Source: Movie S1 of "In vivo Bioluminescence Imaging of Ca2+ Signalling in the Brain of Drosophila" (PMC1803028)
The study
The authors express the calcium-sensitive bioluminescent reporter GFP-aequorin in chosen brain structures of living Drosophila, expose the brain, load it with coelenterazine, and count emitted photons during drug applications, without excitation light.

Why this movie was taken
It is a first test of the method in the mushroom bodies (calyx, cell bodies and lobes), where the OK107 GAL4 line drives the reporter. High potassium (70 mM KCl), which depolarises neurons, is briefly applied to the bath; "KCl" is printed in the first frame shown. Single panel, whole-brain view, 20x objective. Pseudocolour codes photons per pixel (0-5); more photons mean more calcium-triggered light, and isolated pixels can be background counts. Each frame sums 60 s of light and is shifted by 10 s from the previous one, so neighbouring frames overlap; some frames in the file are repeats. Playback is 60 times real speed. No clock, scale bar or structure labels are visible in the frames supplied.

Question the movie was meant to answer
Does light emission from the mushroom bodies change around the KCl application, and if so where, when and for how long?

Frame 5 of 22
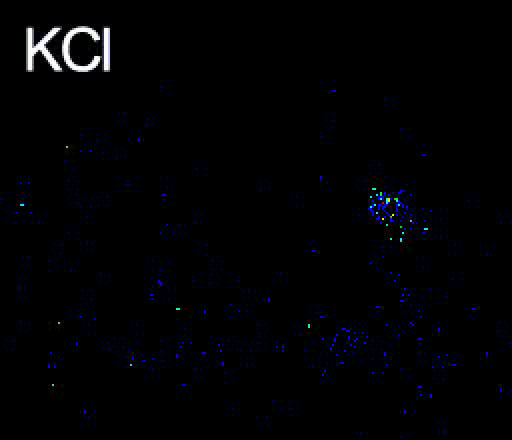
The mushroom bodies are paired centres for olfactory learning, built from Kenyon cells. Each Kenyon cell body sits beside the calyx, where its dendrites receive projection-neuron input, and sends an axon through the peduncle into the lobes: α/β and α′/β′ axons split into a vertical and a medial branch, while γ axons run only medially (PMC3779816). OK107 drives GFP-aequorin in these cells; once loaded with coelenterazine, the protein emits a photon when calcium binds and is consumed in doing so, so light reports calcium weighted by remaining reporter. Raising external potassium should depolarise the membrane directly, opening voltage-gated calcium channels and also releasing transmitter from other neurons onto Kenyon cells.

Here one compact spot is already emitting well above its surroundings, with several photons in some pixels, while a dimmer patch nearer the midline lies apart from it and the opposite side gives only scattered counts. The spot is probably the tip of one vertical lobe and the patch the medial lobe of the same hemisphere: their spacing matches the lobes seen in other recordings from this study, one of which, in a dunce mutant, also answers KCl first at a single vertical lobe tip. Nothing labels them here. The preceding frames hold only a few counts, so nearly all this light arrived in the newest 10 s, and it is the start of a response rather than raised resting calcium. Its one-sidedness may reflect uneven potassium arrival, coelenterazine loading or brain exposure.

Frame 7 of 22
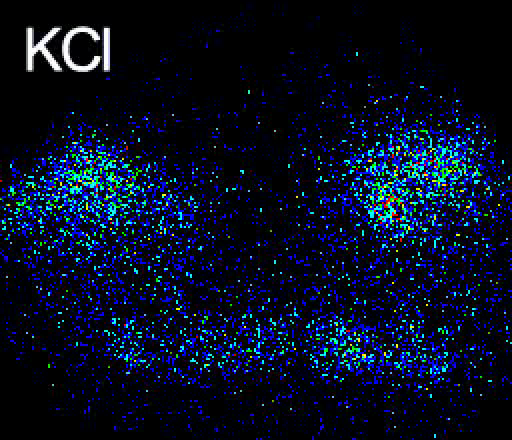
The potassium depolarisation has now recruited the mushroom bodies of both hemispheres, so calcium is rising across the Kenyon cell population. The opposite calyx and cell-body region, almost silent before, lights broadly together with the probable medial lobes on both sides of the midline. In the hemisphere of the early spot, the calyx and cell-body region lags behind both, then surges just lateral to the spot until the two nearly merge. The spot is probably the vertical lobe tip seen against this region, since vertical lobe and peduncle overlap when the brain is viewed this way (PMC4596083). Lobe axons therefore respond at least as early as the cell bodies and dendrites, as expected if potassium depolarises every compartment directly rather than driving input at the calyx alone. The medial lobes brighten less, perhaps because they hold less active reporter, lie deeper, or admit less calcium.

The opposite side's strong emission argues against failed loading or exposure there; staggered potassium arrival better explains the initial asymmetry. Voltage-gated calcium entry probably drives the rise, with synaptic input adding to it. Since the movie began almost dark, little light is yet leaving the 60 s sum, so the growing counts show emission getting stronger with each 10 s. Tissue scatter may contribute to the diffuse light between domains.

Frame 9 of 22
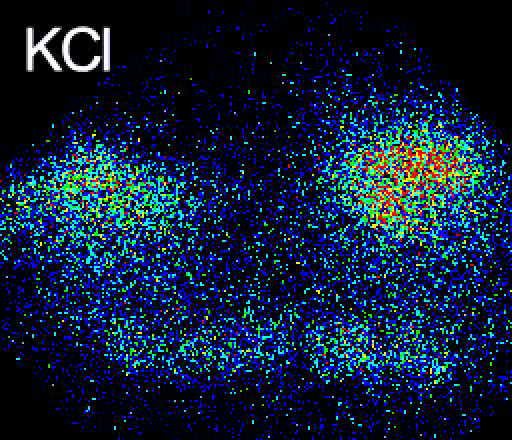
The Kenyon cells are adding calcium-triggered light to every part of the mushroom bodies, but their emission has already passed its peak rate. The calyx and cell-body region of the hemisphere with the early spot is brightest; it has fused with the spot, probably the vertical lobe tip, and now emits at least as strongly, with many pixels at the top of the scale. The other hemisphere and the probable medial lobes also gain, but less.

Almost no light preceded the response, so nothing substantial is yet leaving the 60 s sum and each gain is close to the newest 10 s of emission. That gain falls by about a third in this last step in both hemispheres; clipping of the brightest pixels exaggerates the fall on the bright side, but the other side is barely clipped. The KCl mark is still on, so calcium entry may be slowing through channel inactivation while pumps and exchangers begin to catch up, although aequorin consumption would also cut the light. Aequorin light rises by orders of magnitude over its calcium range (PMC7660078), so regional gaps may exaggerate modest calcium differences. Because the hemispheres remain unequal, staggered potassium arrival alone now looks insufficient; unequal active reporter, depth or potassium access could contribute.

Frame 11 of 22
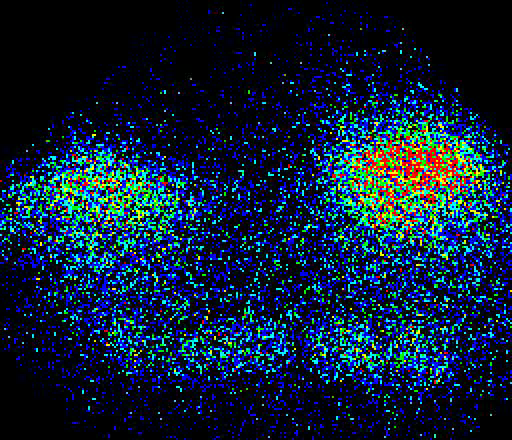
The mushroom body response is reaching a plateau, and its earliest part is starting to fade. In the hemisphere that lit first, the summed light grows a little further, then the early spot, probably the vertical lobe tip, loses many of its high-count pixels while the calyx and cell-body region beside it stays near the top of the scale. The probable medial lobe of the same side also dims slightly. The opposite calyx and cell-body region nearly holds its output.

This plateau is in the 60 s sum rather than in calcium: little new light is arriving, while the light of the first responders is only now beginning to leave the window. Emission therefore kept weakening while the KCl mark was still on, so washout need not have started the decline. Channel inactivation, extrusion by pumps and exchangers, and consumed aequorin are all possible. The KCl mark lasted six frames, about a minute, and has now gone, though potassium could linger in the tissue. Within this hemisphere the sequence, lobe tip first to light and first to fade, supports staggered calcium responses between regions.

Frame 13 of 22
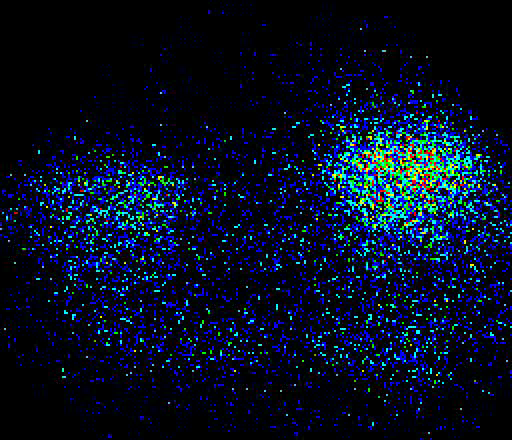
The calcium surge is ending across the mushroom bodies of both hemispheres. The probable medial lobes and the opposite calyx and cell-body region lose much of their light first, and the lobes are now hard to separate from the diffuse counts around them. The calyx and cell-body region of the hemisphere with the early spot largely holds for one step, then loses most of its top-count pixels, though it remains the strongest emitter.

So steep a fall over a few 10 s shifts means that concentrated bursts are leaving the 60 s window with little new light to replace them. The order of loss follows the order of onset: the opposite calyx and the medial lobes lit before the bright calyx did, and they now fade before it. The bright calyx therefore looks later as well as stronger, which fits potassium reaching it last, or a slower build-up there. Within the opposite calyx region the lateral part, which lit first, fades first, leaving the light weighted toward the midline. Pumps and exchangers are probably clearing calcium as voltage-gated entry ends and potassium washes out; reporter consumption could also contribute.

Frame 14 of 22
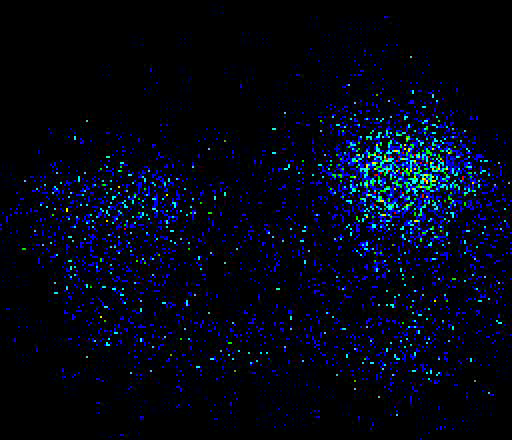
The Kenyon cells of the hemisphere that lit first are now leaving the high-calcium state too. Their calyx and cell-body region and the overlapping early spot, probably the vertical lobe tip, fade together, losing most of their top-count pixels in a single step and leaving a core of mostly low counts. The opposite calyx region thins to a faint patch, and the probable medial lobes barely exceed the background.

A loss this large means the 10 s of light that just left the window held a big share of the remaining photons, with very little new emission replacing it. The brighter side's persistence therefore comes from a later and larger burst there, rather than from calcium being cleared more slowly. Light between the domains falls in parallel with them, as expected if some of it is scatter.

Calcium extrusion after repolarisation probably drives the decline. Because aequorin light drops more steeply than calcium, modest calcium elevation could persist in the dim regions, and reporter consumption cannot be excluded.

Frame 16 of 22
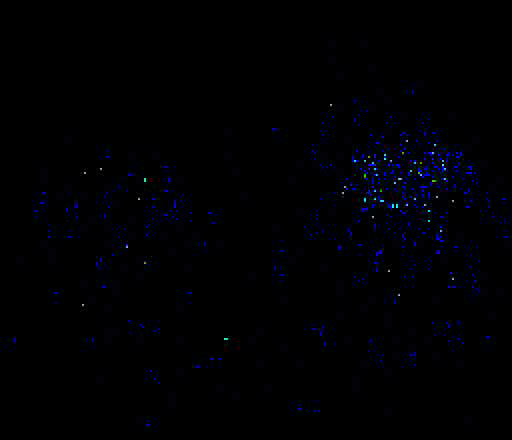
The Kenyon cells have come close to rest, with calcium near the level where aequorin emits little. Over two steps the calyx and cell-body region of the hemisphere that lit first shrinks from a dense core to a loose cluster of mostly low counts. The opposite calyx region and the probable medial lobes end as scattered photons close to background.

Each frame still sums 60 s, so few photons mean the cells have emitted little for most of the last minute; the main burst lies almost wholly before it. Pumps and exchangers have probably cleared most of the calcium, with potassium washing out. The remaining cluster could be the burst's tail or slightly raised calcium.

The early spot, probably the vertical lobe tip, no longer stands out from the calyx region around it, so whatever made it light first has left no lasting local calcium rise that this reporter can show. In other OK107 flies imaged this way, unstimulated Kenyon cells showed no basal calcium activity (PMC4596083), so near-darkness is the expected resting state. Reporter consumption could still hide a resting difference; only a second stimulus would test how much reporter remains.

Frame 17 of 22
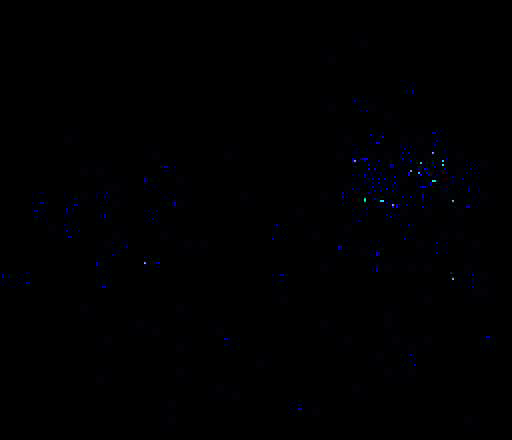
The Kenyon cells have now been almost quiet for most of the last minute, so the calcium surge ended well before the display emptied. In the hemisphere that lit first, the calyx and cell-body region loses most of its remaining counts in one step. Many of the surviving pixels were already lit in the previous sum, so they are probably the same photons counted again, with little new light added. The loss therefore came mainly from the oldest 10 s leaving the window, which favours the burst's tail over sustained raised calcium as the source of the cluster in my last note.

A sparse cluster still marks that region, while the opposite calyx region and probable lobes are hard to tell from background. It may be the last of the tail or resting emission. Pumps and exchangers have probably restored low calcium after repolarisation, although reporter consumption could also lower this light.

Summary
Kenyon cells receive odour input in the calyx and send axons to the vertical and medial lobes. KCl should depolarise them directly, opening voltage-gated calcium channels, and add synaptic drive. Calcium entering the cell makes GFP-aequorin emit and consumes it. After four almost dark frames, a compact spot, probably one vertical lobe tip, lights first in frame 5. The opposite calyx and cell-body region and the medial lobes follow in frame 6, and the calyx beside the spot surges in frame 7 to become the strongest emitter. The summed light peaks in frames 10 and 11, falls steeply through frames 13 and 14, and is almost gone by frame 17.

Frames 5 to 17 are all different, so at 10 s per frame they span 120 s. Because the movie starts dark, each early gain is close to new light: emission is strongest in frames 7 to 9 and roughly nine tenths of it arrives within about 50 s. It weakens while the KCl mark is still on, so channel inactivation, calcium extrusion or reporter consumption probably began the decline before washout.

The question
Yes: mushroom body emission rises strongly from near darkness with the KCl mark, which lasts six frames (about a minute), and returns close to background. Frame 5 shows the onset, frame 9 the bilateral rise, frames 13 and 14 the decline, and frame 17 near-quiet. The calyx and cell-body regions emit most and the medial lobes less. The answer is clear for a transient rise and good for its timing to about 10 s, but partial for place, because no labels confirm the structures. The mark may not match potassium's arrival in the tissue, the brightest pixels are clipped, and single photons often vanish from the display before their 60 s are up, so the fade looks about 10 s too early. Without a vehicle control or calcium channel block, the movie alone cannot prove that KCl caused the rise or by which route.

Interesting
First, a spot matching one vertical lobe tip lights before its neighbours and loses its top counts early. Another KCl recording in this study, in a dunce mutant, also starts at one vertical lobe tip and reaches the calyces last. This could mean that lobe axons are more excitable or simply that potassium reaches the tip first. I am sure of the order, fairly sure of the structure, and not of the cause. Drivers restricted to α/β or α′/β′ cells and a bath dye tracking delivery would test this.

Second, within the opposite calyx and cell-body region, emission toward the midline lags the lateral part by roughly 10 s, so the remaining light shifts medially by frame 13. With nicotine, the calyx answers slightly before the cell bodies (PMC4596083), and the same order could apply here; uneven washing is the alternative. I am fairly sure of the shift; shorter integration windows and reversed perfusion direction would test it.

Third, the medial lobes fade into background while one calyx and cell-body region still emits strongly (frame 13). Much of this follows from timing, since the lobes lit about 10 s earlier than that calyx, but faster calcium clearance in axons or less reporter could add to it. I am sure of the dimming but not of clearance rates. Normalising to total remaining aequorin, discharged by lysis, and comparing rate constants would separate these.

